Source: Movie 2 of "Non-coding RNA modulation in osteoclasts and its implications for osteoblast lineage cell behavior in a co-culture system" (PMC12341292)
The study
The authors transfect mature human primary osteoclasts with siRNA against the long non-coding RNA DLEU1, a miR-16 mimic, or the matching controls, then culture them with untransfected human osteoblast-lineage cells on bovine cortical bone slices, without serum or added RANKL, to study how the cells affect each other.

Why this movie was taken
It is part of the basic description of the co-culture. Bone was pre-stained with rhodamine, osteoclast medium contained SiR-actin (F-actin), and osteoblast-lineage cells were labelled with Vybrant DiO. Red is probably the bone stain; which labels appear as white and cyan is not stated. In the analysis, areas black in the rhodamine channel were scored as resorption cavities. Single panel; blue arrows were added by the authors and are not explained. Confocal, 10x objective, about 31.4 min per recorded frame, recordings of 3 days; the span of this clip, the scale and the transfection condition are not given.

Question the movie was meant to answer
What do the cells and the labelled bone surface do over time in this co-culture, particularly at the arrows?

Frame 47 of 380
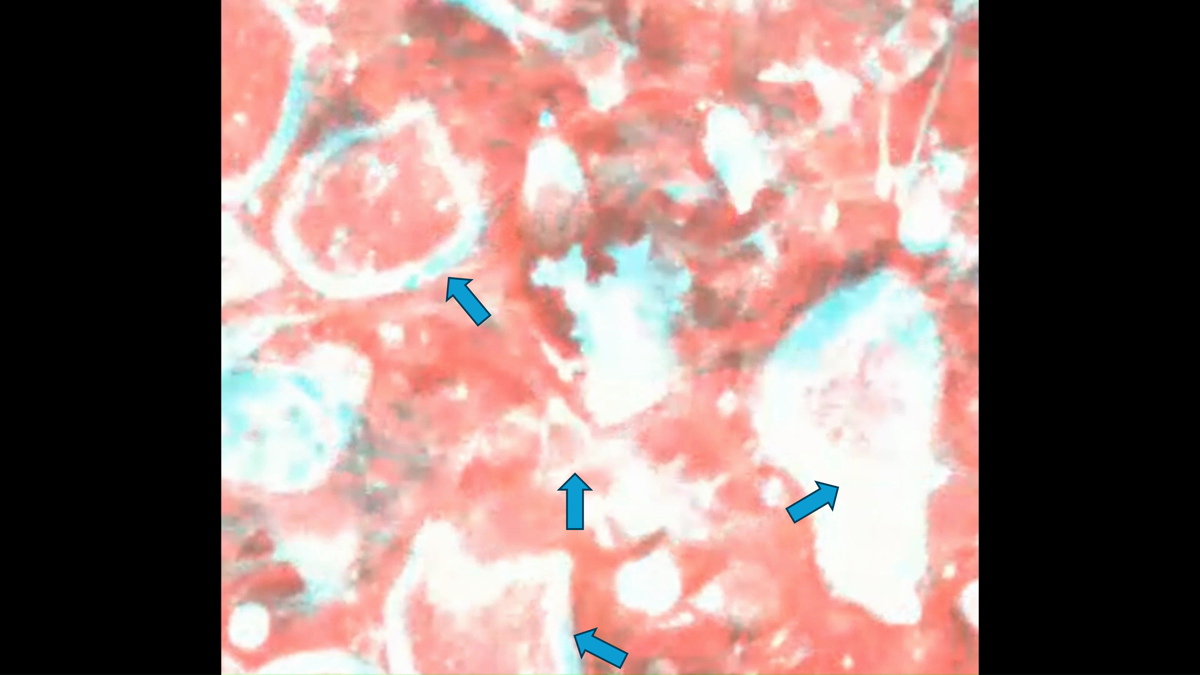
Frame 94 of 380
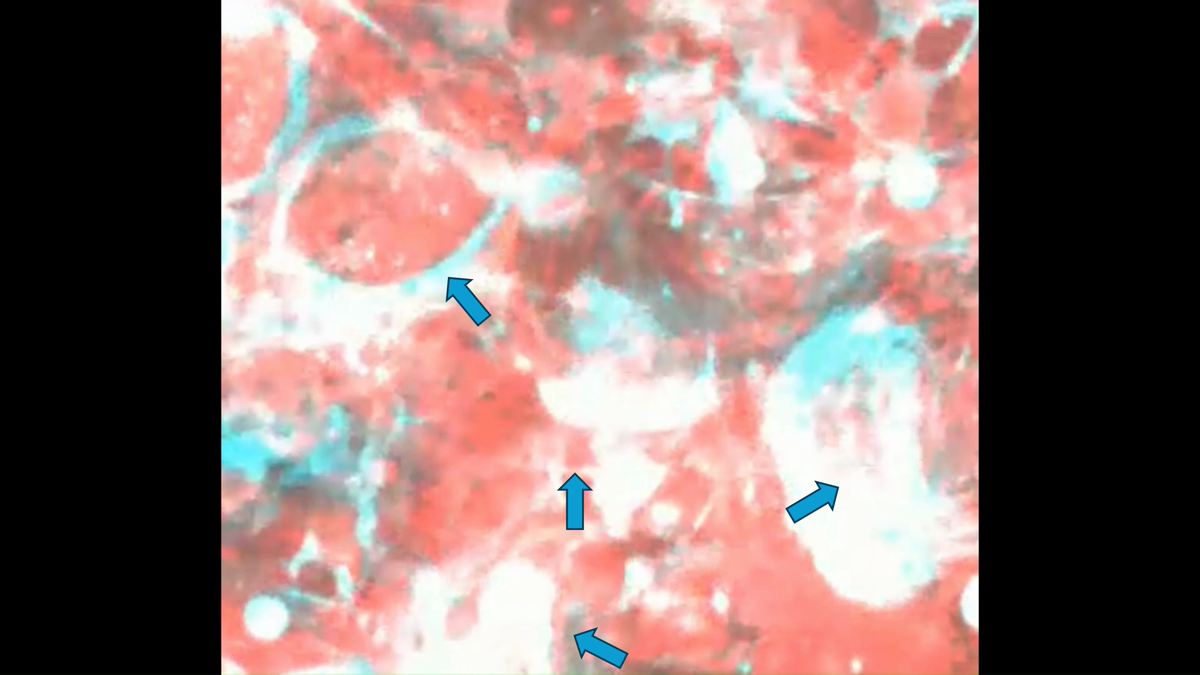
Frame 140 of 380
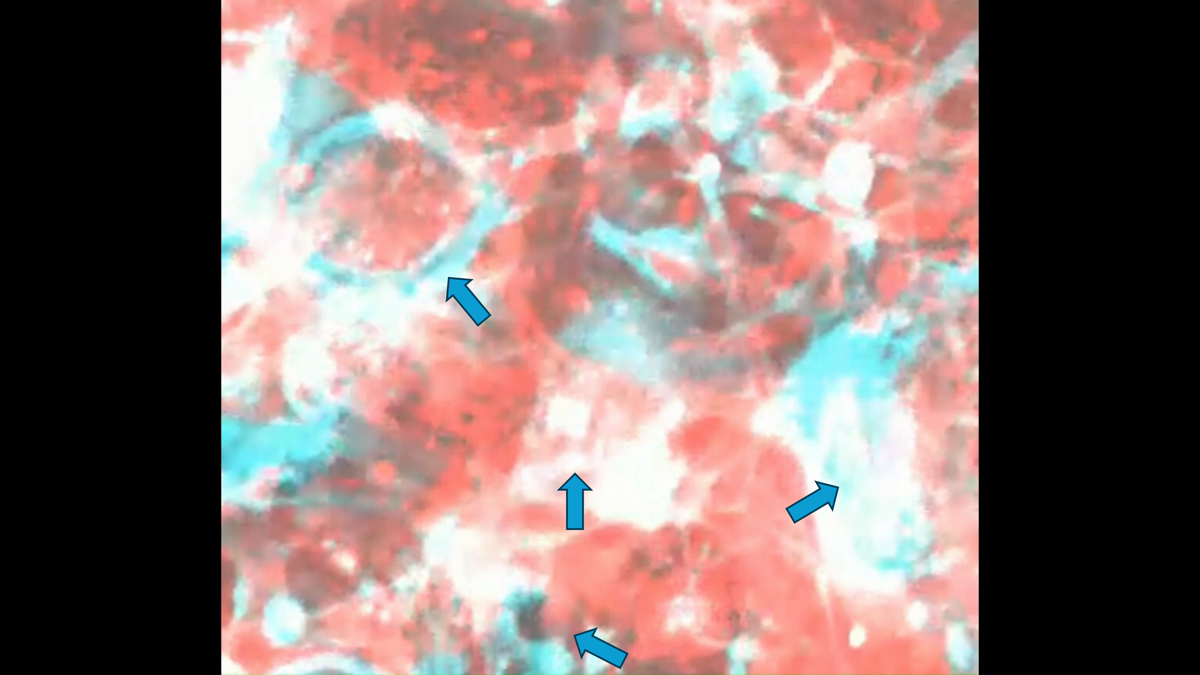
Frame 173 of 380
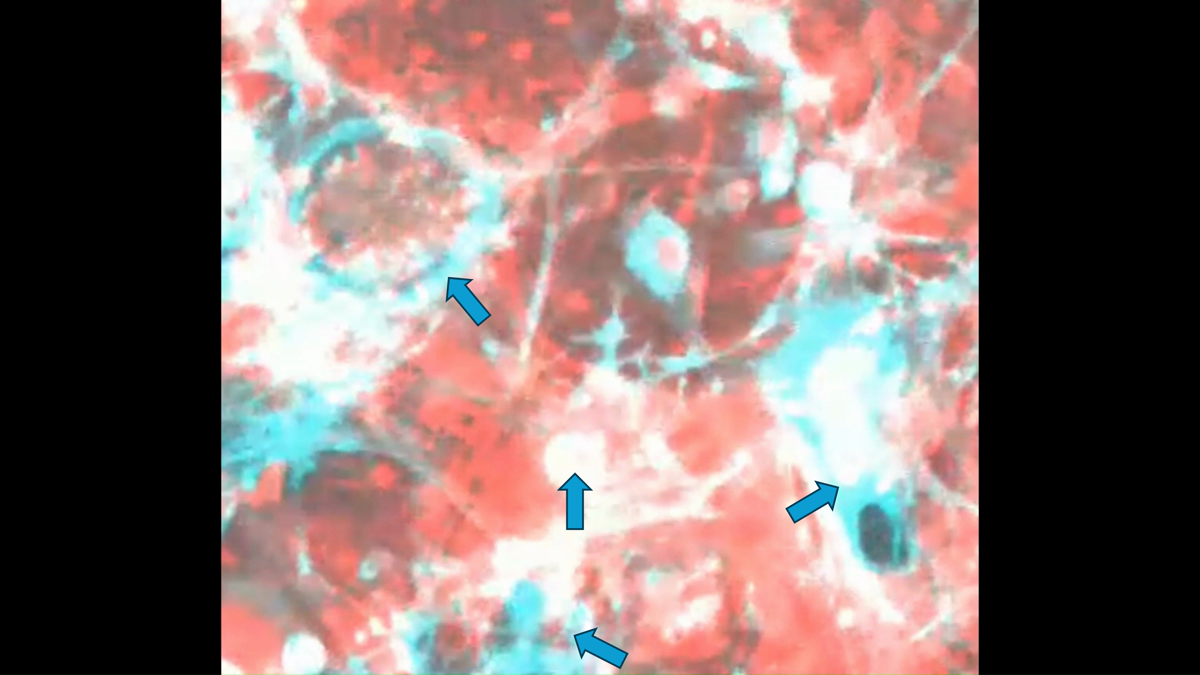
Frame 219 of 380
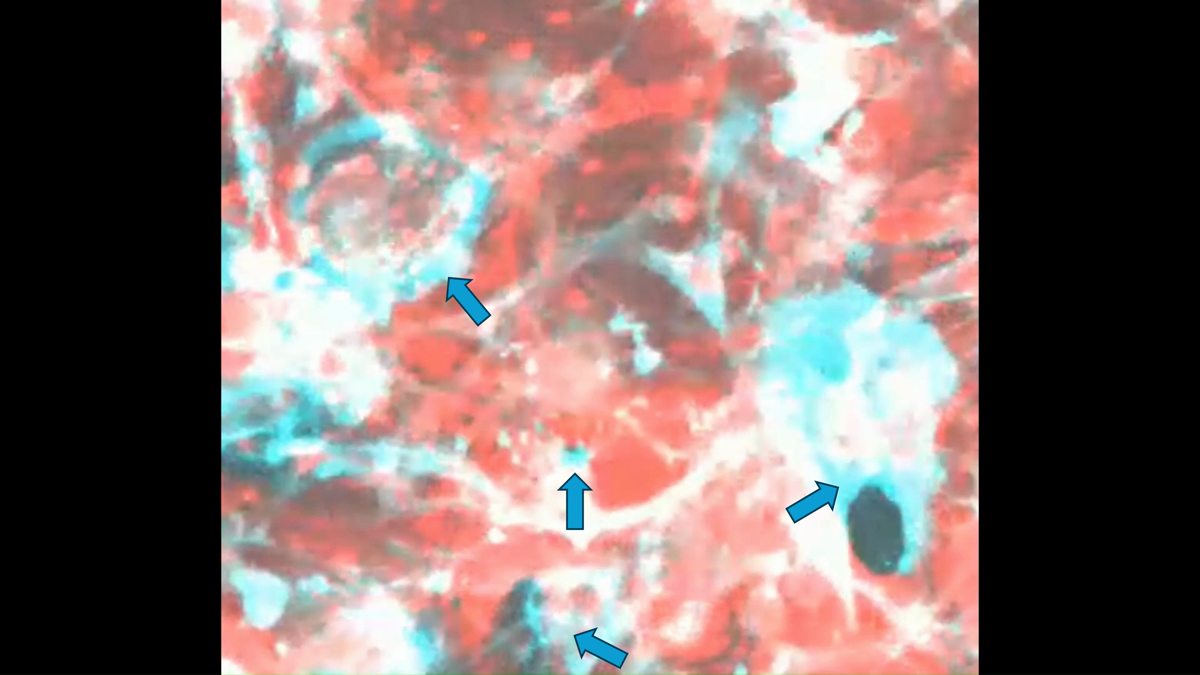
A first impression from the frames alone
Long-lived actin rim appears to lie over stain-depleted bone while most of the enclosed bone stays stained. Seen: from about frame 42, part of the rim shows cell label with little bone stain. This persists for well over 100 frames while the enclosed bone stays mostly stained. When this margin is lost at frame 229, depleted bone lies beside the arrow where the rim had been. Known: the sealing zone is thought to attach tightly, with erosion occurring in the space it encloses. Inference: the visible band may be a narrow belt-shaped osteoclast body with its own ruffled border, or a ring that slowly shifts over bone it has already eroded, so that erosion is annular before it is central. The signal seen before uncovering means this does not rest only on what the withdrawal exposed. Dense label could still distort the bone signal, and the interior also dulls later.

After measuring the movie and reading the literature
Bone stain fades under part of osteoclast rim
In one bone-eating cell's ring, bone stain faded under the rim before it faded inside in 12 of 24 directions, but the reverse or a tie was seen in the other 12, so erosion in a ring before the centre is not shown, and a sealing band lying on an eroded cavity wall is already known.

The test that matters most came out mixed. Osteoclasts are thought to seal a patch of bone with an actin ring and erode what lies inside; the first reader proposed that in the upper-left ring erosion runs under the rim before the centre. Dividing that ring into 24 sectors, stain fell first under the rim in 12, first in the interior in 8, and together in 4; at a stricter level it was 10 against 10. Erosion of a full ring before the centre is therefore not shown.

What is real is an arc at the arrow. There, red falls from 243 at frame 1 to 215 at frame 54 and 183 at frame 95 while cell label stays bright. A stretch of the same ring with equally bright label keeps red near 250 until frame 145, so dense label alone does not make the band. The field does not drift, and the arc coincides with the edge of the final cavity. A second early arc, to the north-west, adjoins a dark patch already present in frame 1.

The claim that the enclosed bone stays stained is weak. Over half its pixels are at the display ceiling at frame 89, so early loss would be invisible. It dulls by frame 173, although bone outside by then reads the same. When the cell withdraws at frames 223-235, darkness is exposed well inside the former rim, and central red falls by about 50 units in one image with label unchanged. Some interior red may have belonged to the cell. At the right arrow, loss under label can be detected, yet uncovering lowers red by a further 60 units, so label can hide part of it.

The best reading is a sealing band on the wall of a cavity that began at part of its margin. The wall position and the enzymatic cause are inferred; no depth or acid signal exists. This geometry is published for trench mode. Only the order differs from the centre-outward clearing described in pits, and it is contradicted by 8 sectors. A belt-shaped cell body with its own ruffled border has no direct support.

In Movie 3, both rings have less red under the rim than inside in most sectors, but rim red in the right ring is close to that outside, and order was not measured. Movie 1 cannot test it.

The paper uses the movie only to show that osteoclasts resorb bone; the text passages, Figs. 1, 3 and 4 and all nine image supplements contain no such analysis. This is one arc in one cell, of modest interest.

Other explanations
1. Interior eroded earlier but masked by red in or on the cell, or by label bleed (about 45% that it contributes; compatible with the best explanation). For: central red falls about 50 in one image with label unchanged; red and label drops coincide within one image in 45% of pixels vs 17% shuffled; red or white objects later cross already dark cavity; at the right arrow red drops a further 148 to 84 on uncovering, so label may add about 60. Supplementary Fig. S1 shows osteoclasts can carry red siGLO, though whether it was used in this movie is not stated. Against: cyan cell mass with label 240-250 has red of only 107-135; re-covered cavity reads only 120-137; interior texture persists like bone (lag-1 r 0.86 vs 0.56-0.91).

2. Sideways, trench-like sweep finishing the interior over frames 223-309 (about 20%). For: dark area 24% to 87%. Against: step-like drops (2-step maximum 94% of total).

3. Belt-shaped osteoclast body with its own ruffled border, or full annular erosion (about 3%). Against: 12 of 24 sectors, different times; no ruffled-border marker.

4. Dense label simply attenuating red (about 5%). Against: equal-label control arc.

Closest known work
NEAREST: PMC5482982 (opened), Soe and Delaisse 2017, same actin and rhodamine time-lapse. Same: in trench mode only the leading edge of the sealing zone is on bone surface, the rest lies on cavity walls; about 80% of trenches begin as pits. Differs: in pits the zone lies flat and collagen clears centrifugally. Left as new: at most, one ring in which an arc under the band darkens before the enclosed bone.

PMC8042231 (opened): sealing zone glides inside the cavity and lines resorbed walls; cathepsin K secretion toward the ruffled-border periphery. No such movie sequence in passages read.

PMC3827903 (opened): actin ring attached to the wall inside the trail by confocal 3D; fixed trail on dentin, not a closed ring followed in time.

PMC12266958 (opened): same co-culture method; stagnating cells re-orient their sealing zone at one excavation; no stain-under-rim analysis in passages read.

PMC3605329 (opened): subdomains inside the ring, cathepsin K central in round rings; background.

PMC7460581, PMC4665108: abstracts only.

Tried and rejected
Full-ring, rim-first order: came out against (12 vs 8, 10 vs 10, 9 vs 7 sectors at three thresholds). Drift or spliced frames: no drift, only duplicated video frames. Label attenuation as sole cause: rejected by control arc. Global dimming: the arrow rim falls before bone outside does, but by frame 173 interior and bone outside read alike. Moving interior texture as proof of cell-borne dye: not supported. Movie 3 interior red loss on departure: inconclusive, gradual and shared with bone. Other rings of the main movie: order not measured sector by sector; lower and right cells were label-filled, so no rim-versus-interior test. Cannot be run here: z-stack, unsaturated raw rhodamine, depth map, enzyme or acid markers, scale in µm.

